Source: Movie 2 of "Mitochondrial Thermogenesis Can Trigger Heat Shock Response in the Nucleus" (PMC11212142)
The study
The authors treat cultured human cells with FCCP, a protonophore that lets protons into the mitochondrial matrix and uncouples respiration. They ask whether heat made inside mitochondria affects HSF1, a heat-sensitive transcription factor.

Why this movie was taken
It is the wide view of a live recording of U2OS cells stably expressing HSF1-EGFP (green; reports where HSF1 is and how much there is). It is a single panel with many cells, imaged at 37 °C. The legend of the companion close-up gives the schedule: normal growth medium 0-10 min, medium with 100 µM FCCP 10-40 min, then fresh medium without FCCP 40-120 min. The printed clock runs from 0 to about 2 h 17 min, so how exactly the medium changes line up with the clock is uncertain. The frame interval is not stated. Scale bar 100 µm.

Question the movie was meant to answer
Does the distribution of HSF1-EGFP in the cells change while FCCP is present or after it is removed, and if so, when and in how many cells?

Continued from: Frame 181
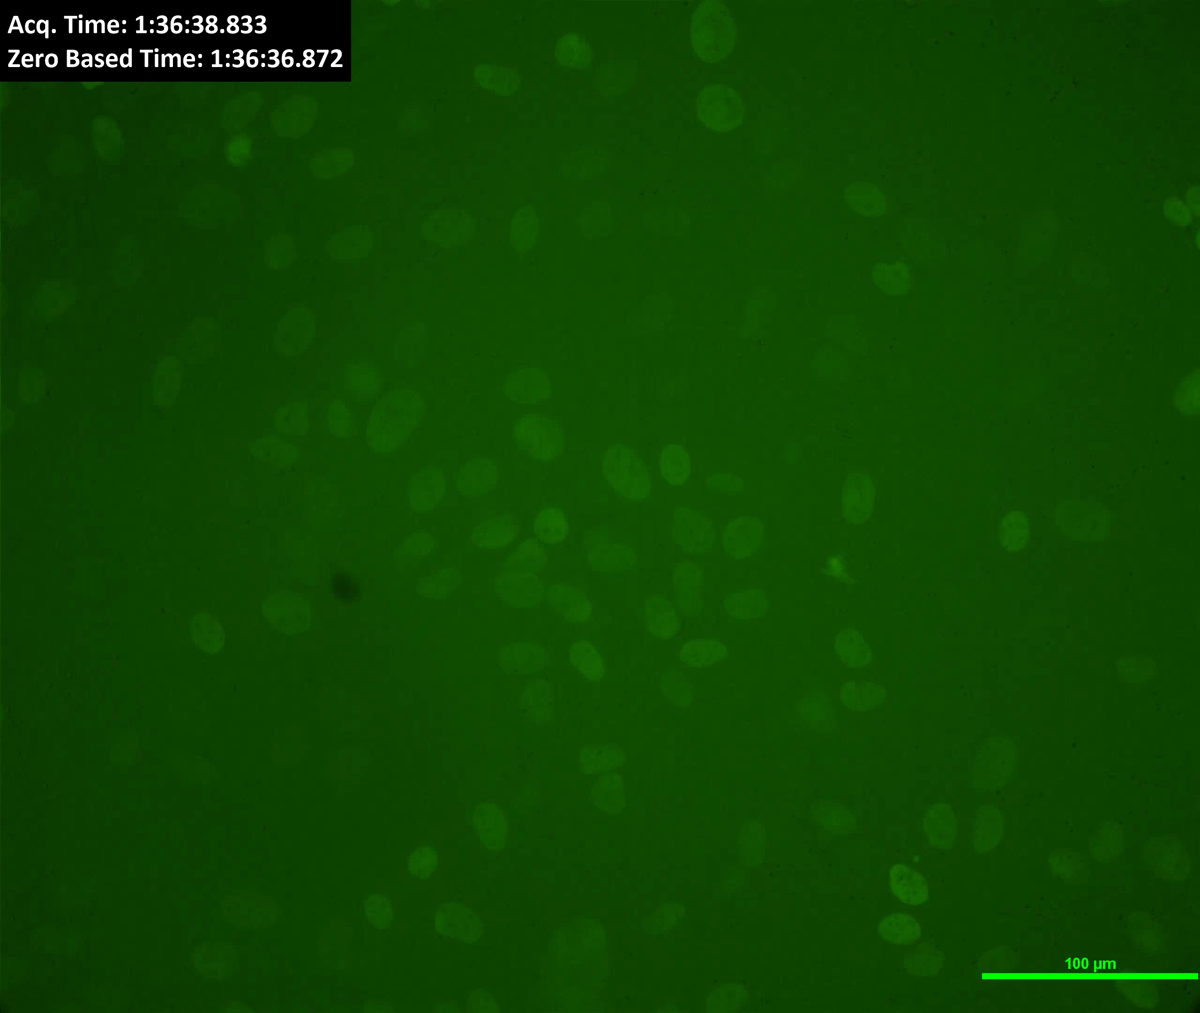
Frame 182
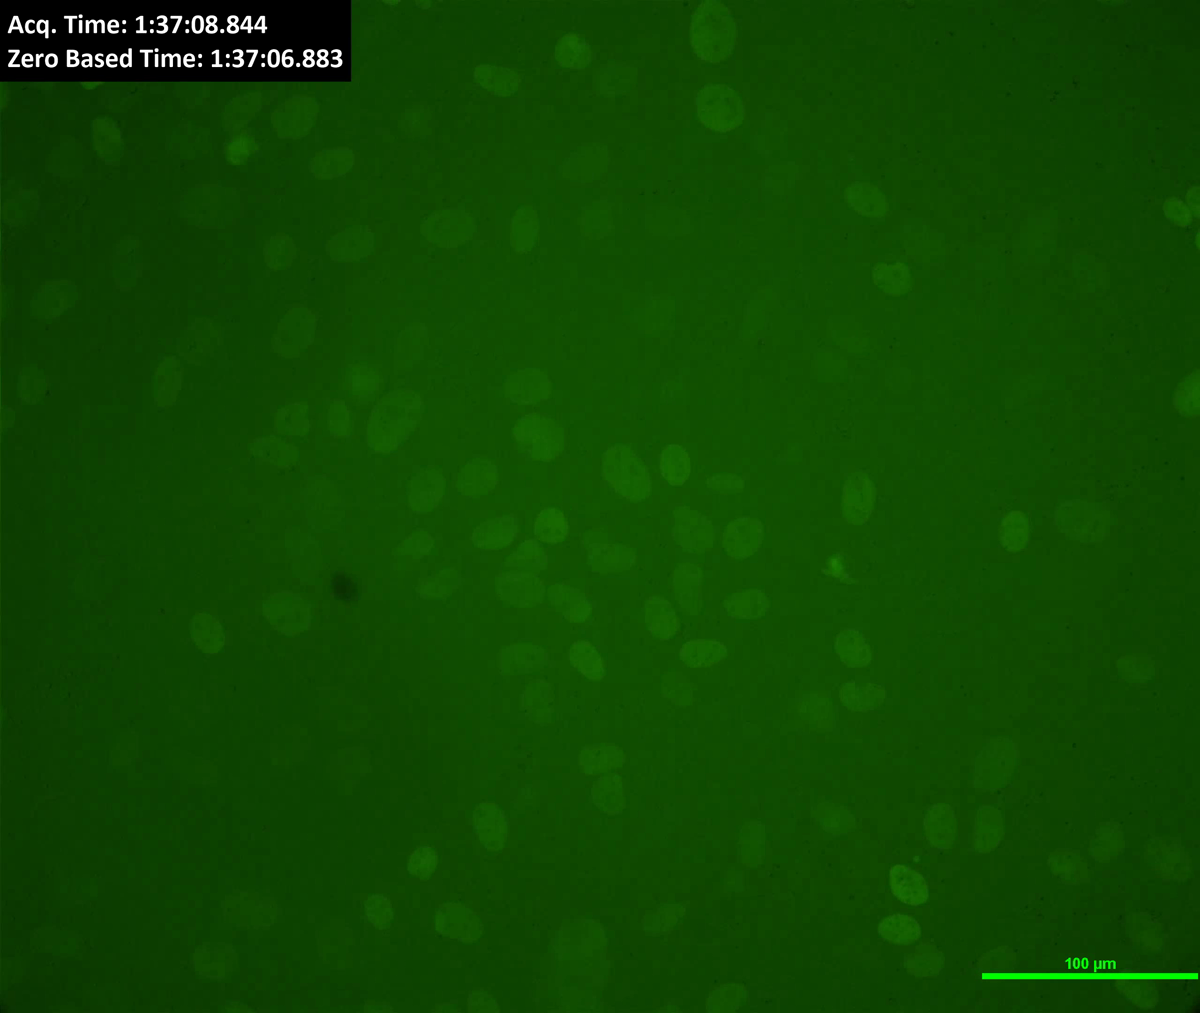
HSF1 stays in its recovered, diffuse state over these 30 seconds. Nuclei across the field, including the slow ones at the left edge, keep a smooth HSF1-EGFP signal, with no clear foci returning. So short an interval adds little beyond showing that the cleared state is not flickering back. The brighter nucleus of the lower-right pair still looks mottled, but its dark patches are probably nucleoli excluding HSF1 rather than gaps between stress bodies, although very small foci could be hidden in that texture.

The condensed body right of the central cluster keeps one bright core with a ragged skirt, and the compact one at upper left looks slightly broader. Both differences are small enough to be focus or haze, and neither body separates into two sets, so nothing here adds support for mitosis or settles either cell's fate.

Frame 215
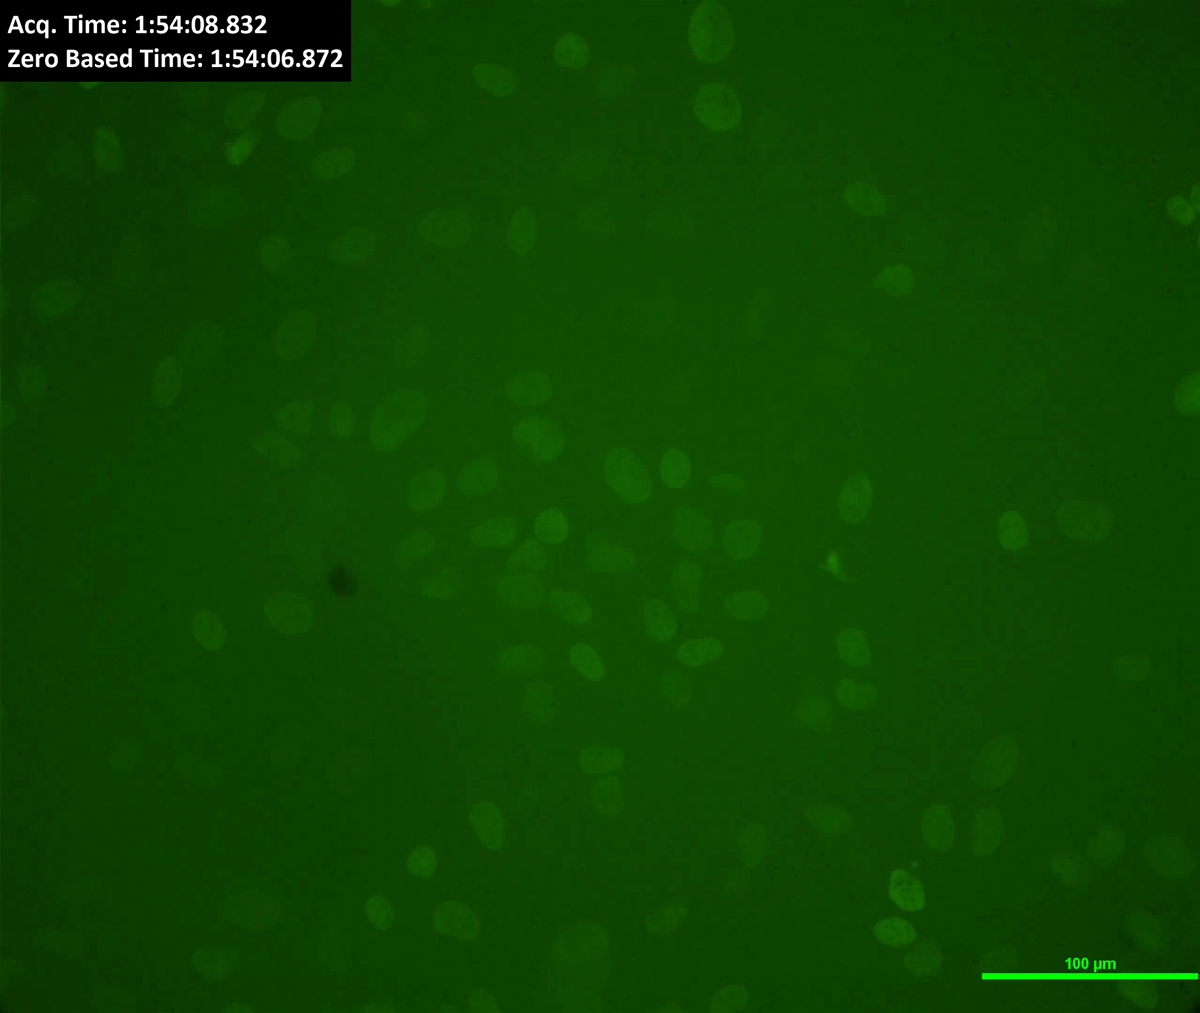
HSF1 holds its resting, diffuse arrangement through these 17 minutes, to about 75 minutes after the probable washout. Nuclei that cleared early and the slow ones at the left edge all keep a smooth or only softly mottled signal, with no clear foci returning. HSF1 therefore seems to be stably restrained again, probably because chaperones are no longer occupied by misfolded protein. A second stress wave, for example from delayed damage after repolarisation, is not seen.

Individual cells still change. The blurred, rounded body just above the large pale nucleus left of the cluster is present at 1:42:38 and gone by 1:43:38, while its neighbours stay in place and in focus. It is the cell that shrank during FCCP and lifted out of focus near 29 minutes, so it stayed loosely attached for over an hour before it was lost, by detaching or rupturing. Its loss says nothing about HSF1 turnover.

The compact upper-left body narrows to an oblique wedge, and the one right of the cluster stays ragged and shrinks a little further. Neither divides; for the second, continued condensation points to a dying cell.

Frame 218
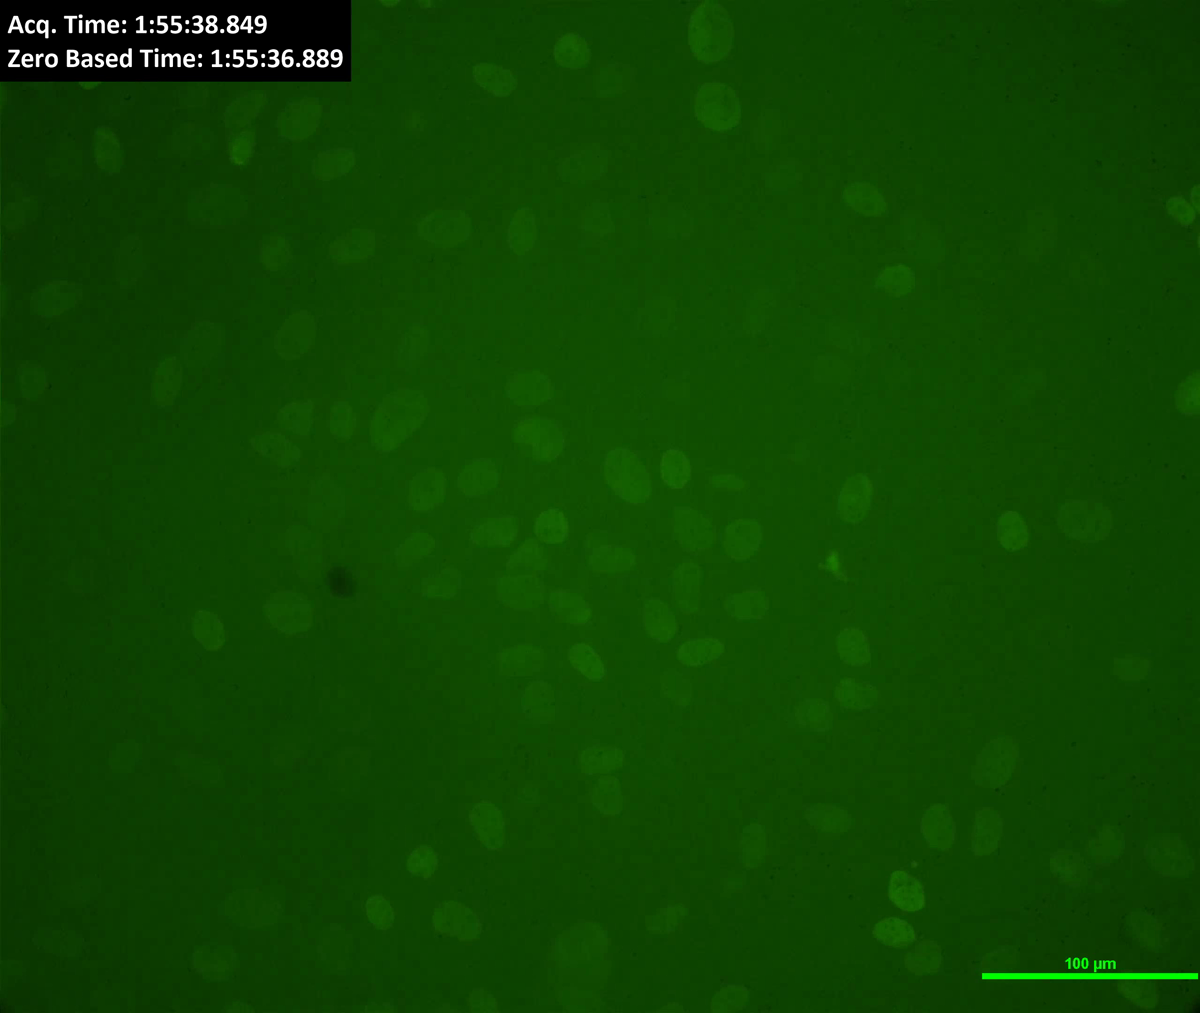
HSF1 stays in its recovered, diffuse state over these 90 seconds. Nuclei across the field, including those near the left edge and around the dark body, keep the same smooth or softly mottled signal, and no clear foci return. The slight dimming and brightening follow the haze between frames, so they are not evidence of HSF1 turnover. So short an interval only extends the stable recovery a little further.

The compact upper-left body is the one cell that visibly changes: its oblique wedge loses its upper flare and becomes a shorter, more upright body. A contracting or blebbing cell could do this within a minute or two. A turning chromosome plate is less likely, because this cell has been rounded since the start without dividing and HSF1 is largely excluded from mitotic chromosomes in other cells (PMC10250243). The body right of the cluster keeps its bright core and ragged skirt.

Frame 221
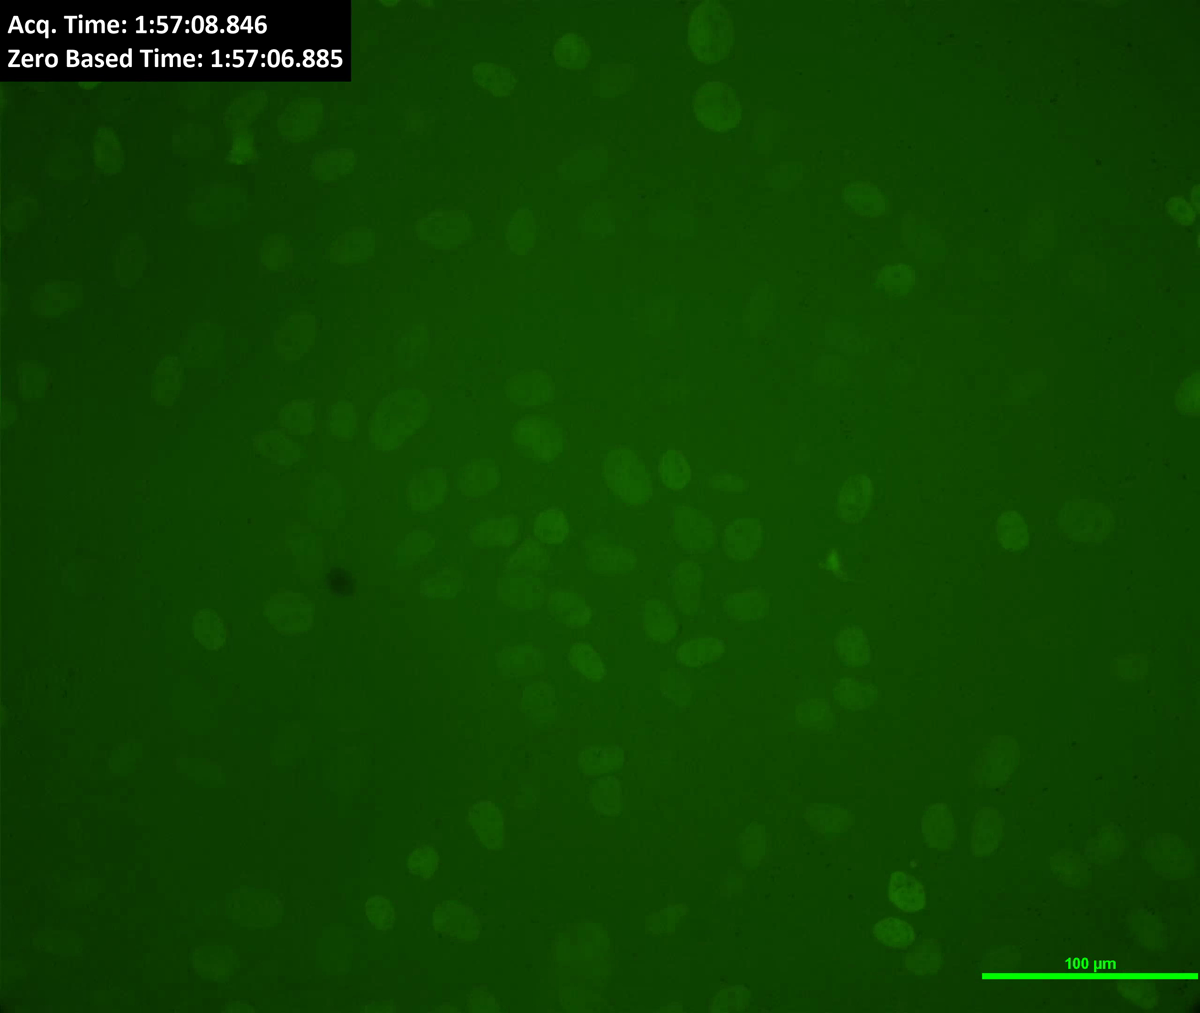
HSF1 stays diffuse over these 90 seconds, nearly 80 minutes after the probable washout. Nuclei in the central cluster, at the left edge and in the lower-right pair keep their smooth or softly mottled signal with no returning foci, so the stress switch remains off. Very faint nuclei fade and reappear with the haze, which is not HSF1 turnover.

The compact upper-left body again changes shape on its own. It is short and upright until about 1:56:08, then by 1:56:38 spreads into a dimmer wedge with a flared base, and it keeps that form at 1:57:08 while neighbouring nuclei hold their outlines. A flare on alternate sides within minutes fits a mobile, contracting or blebbing cell. This cell was also restless before FCCP and almost still during it, so the movement probably depends on ATP and has come back with it. The body right of the cluster keeps its bright core and ragged skirt.

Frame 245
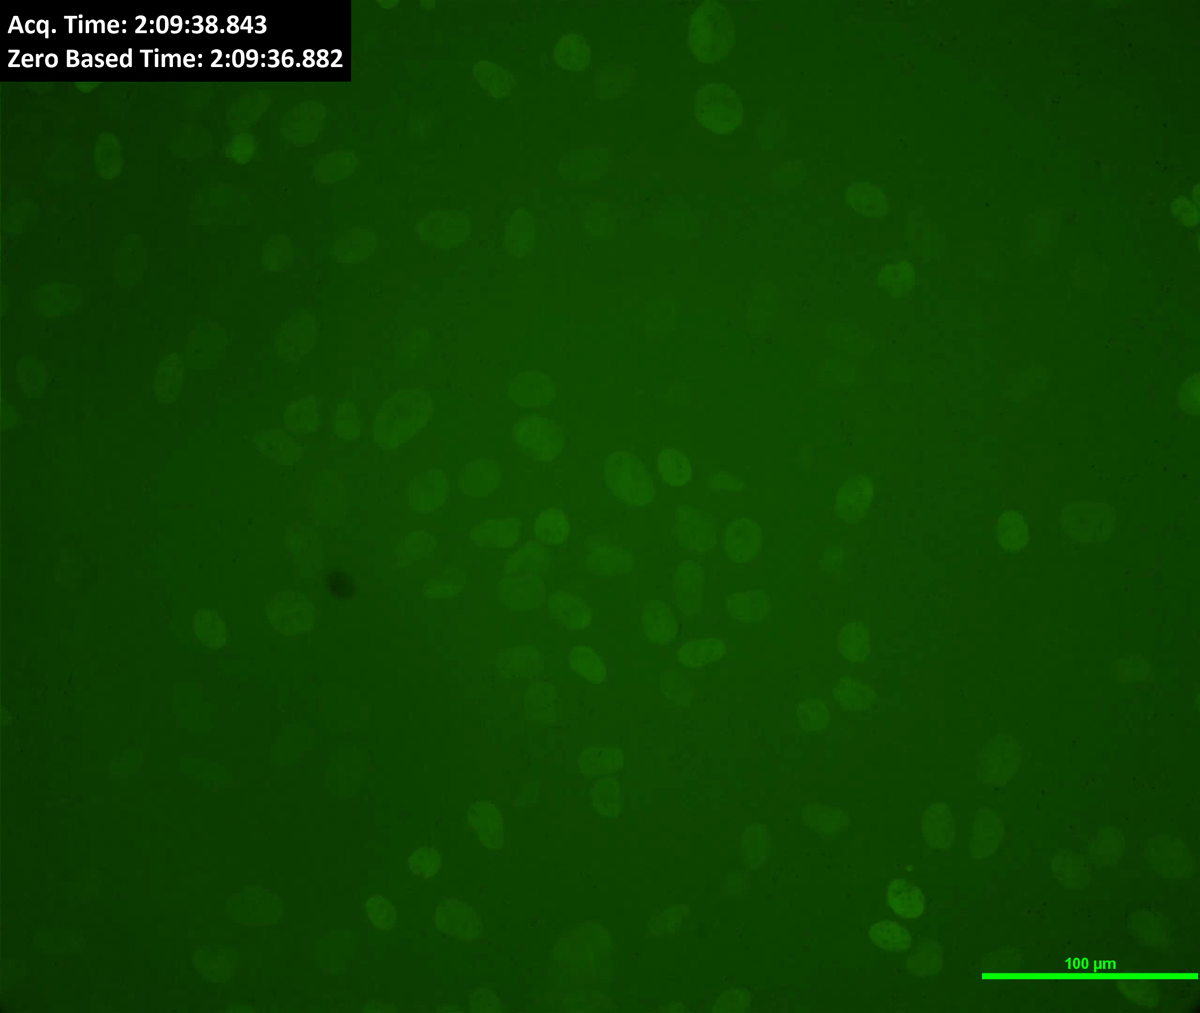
HSF1 holds its diffuse resting arrangement through about 90 minutes after the probable washout. Nuclei in the cluster, at the left edge and in the lower-right pair stay smooth or softly mottled, and no clear foci return.

The two compact cells change instead. The one right of the cluster keeps its bright core and ragged skirt until about 2:06, then broadens and blurs, and its brightness falls from about 2:08 so that only a faint, rounded patch remains at 2:09:38 while its neighbours stay sharp. This cell condensed before FCCP and never formed daughter sets, so so abrupt a loss now strongly favours death. The cell probably rounded up and lifted out of focus, or its membrane ruptured and let HSF1-EGFP leak out; broadening before fading would suit either. The upper-left body keeps shifting shape, then draws in its flare to become a compact, rounded body. That fits a contracting cell, but its fate is still open. Neither change represents HSF1 reactivation, and because the lost cell was abnormal before FCCP, its loss cannot be put down to FCCP.

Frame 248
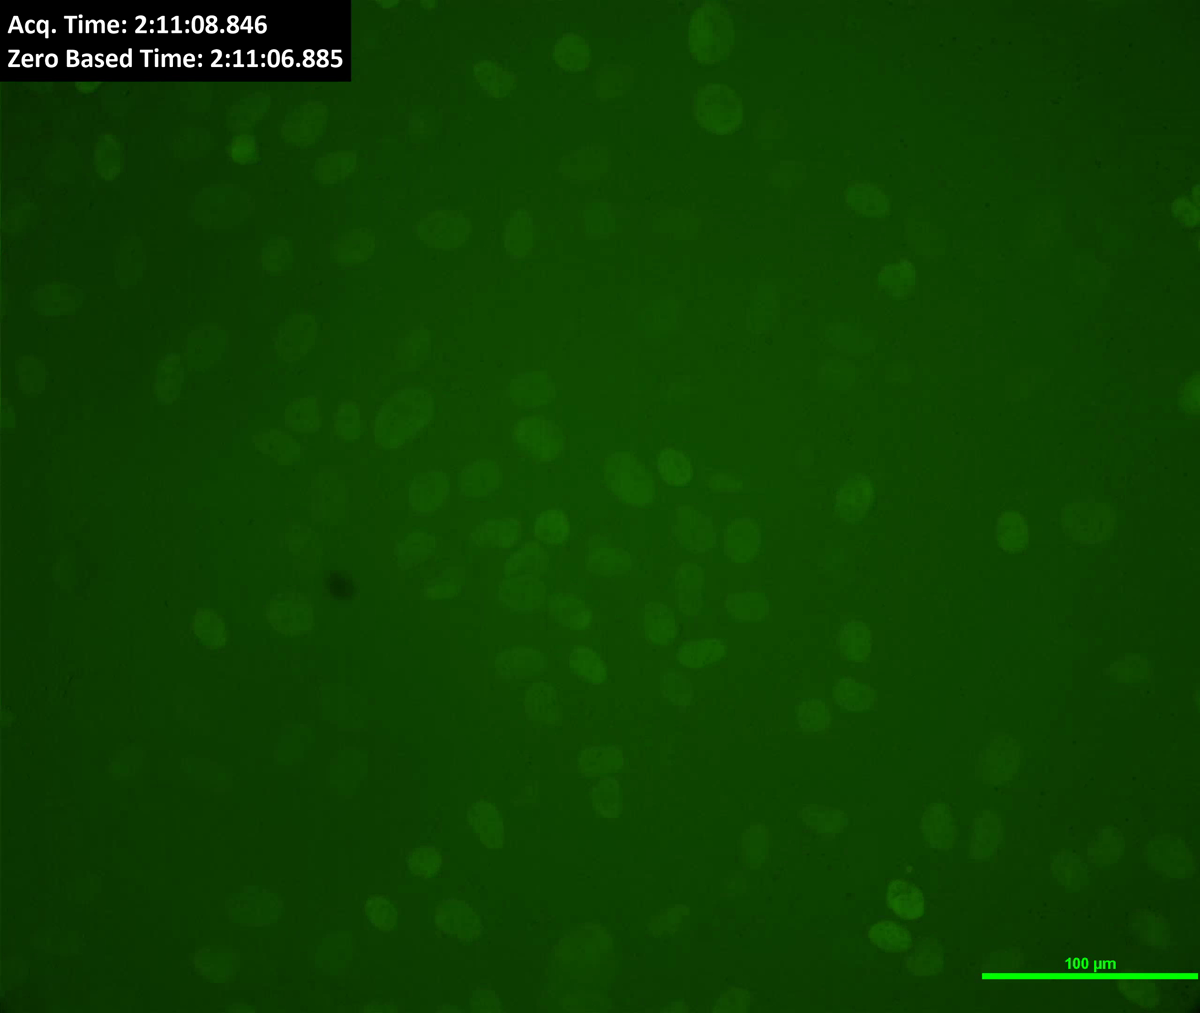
HSF1 stays diffuse over these 90 seconds, with no foci returning in the central cluster, at the left edge or in the lower-right pair. All nuclei dim slightly around 2:10:38 and recover together with the haze, so this is not HSF1 turnover.

The cell right of the cluster loses the last of its visible HSF1-EGFP. The faint, rounded patch left at 2:09:38 is weaker by 2:10:08 and indistinguishable from background by 2:10:38. It stays absent when the haze recovers, while the nuclei around it keep their positions and outlines. This completes the loss seen in the previous interval and makes survival through a delayed division still less likely. The staged fading would suit HSF1-EGFP leaking through a ruptured membrane, but a rounded cell drifting out of focus would look the same.

The compact upper-left body stays small, bright and rounded without dividing, so its fate remains open.

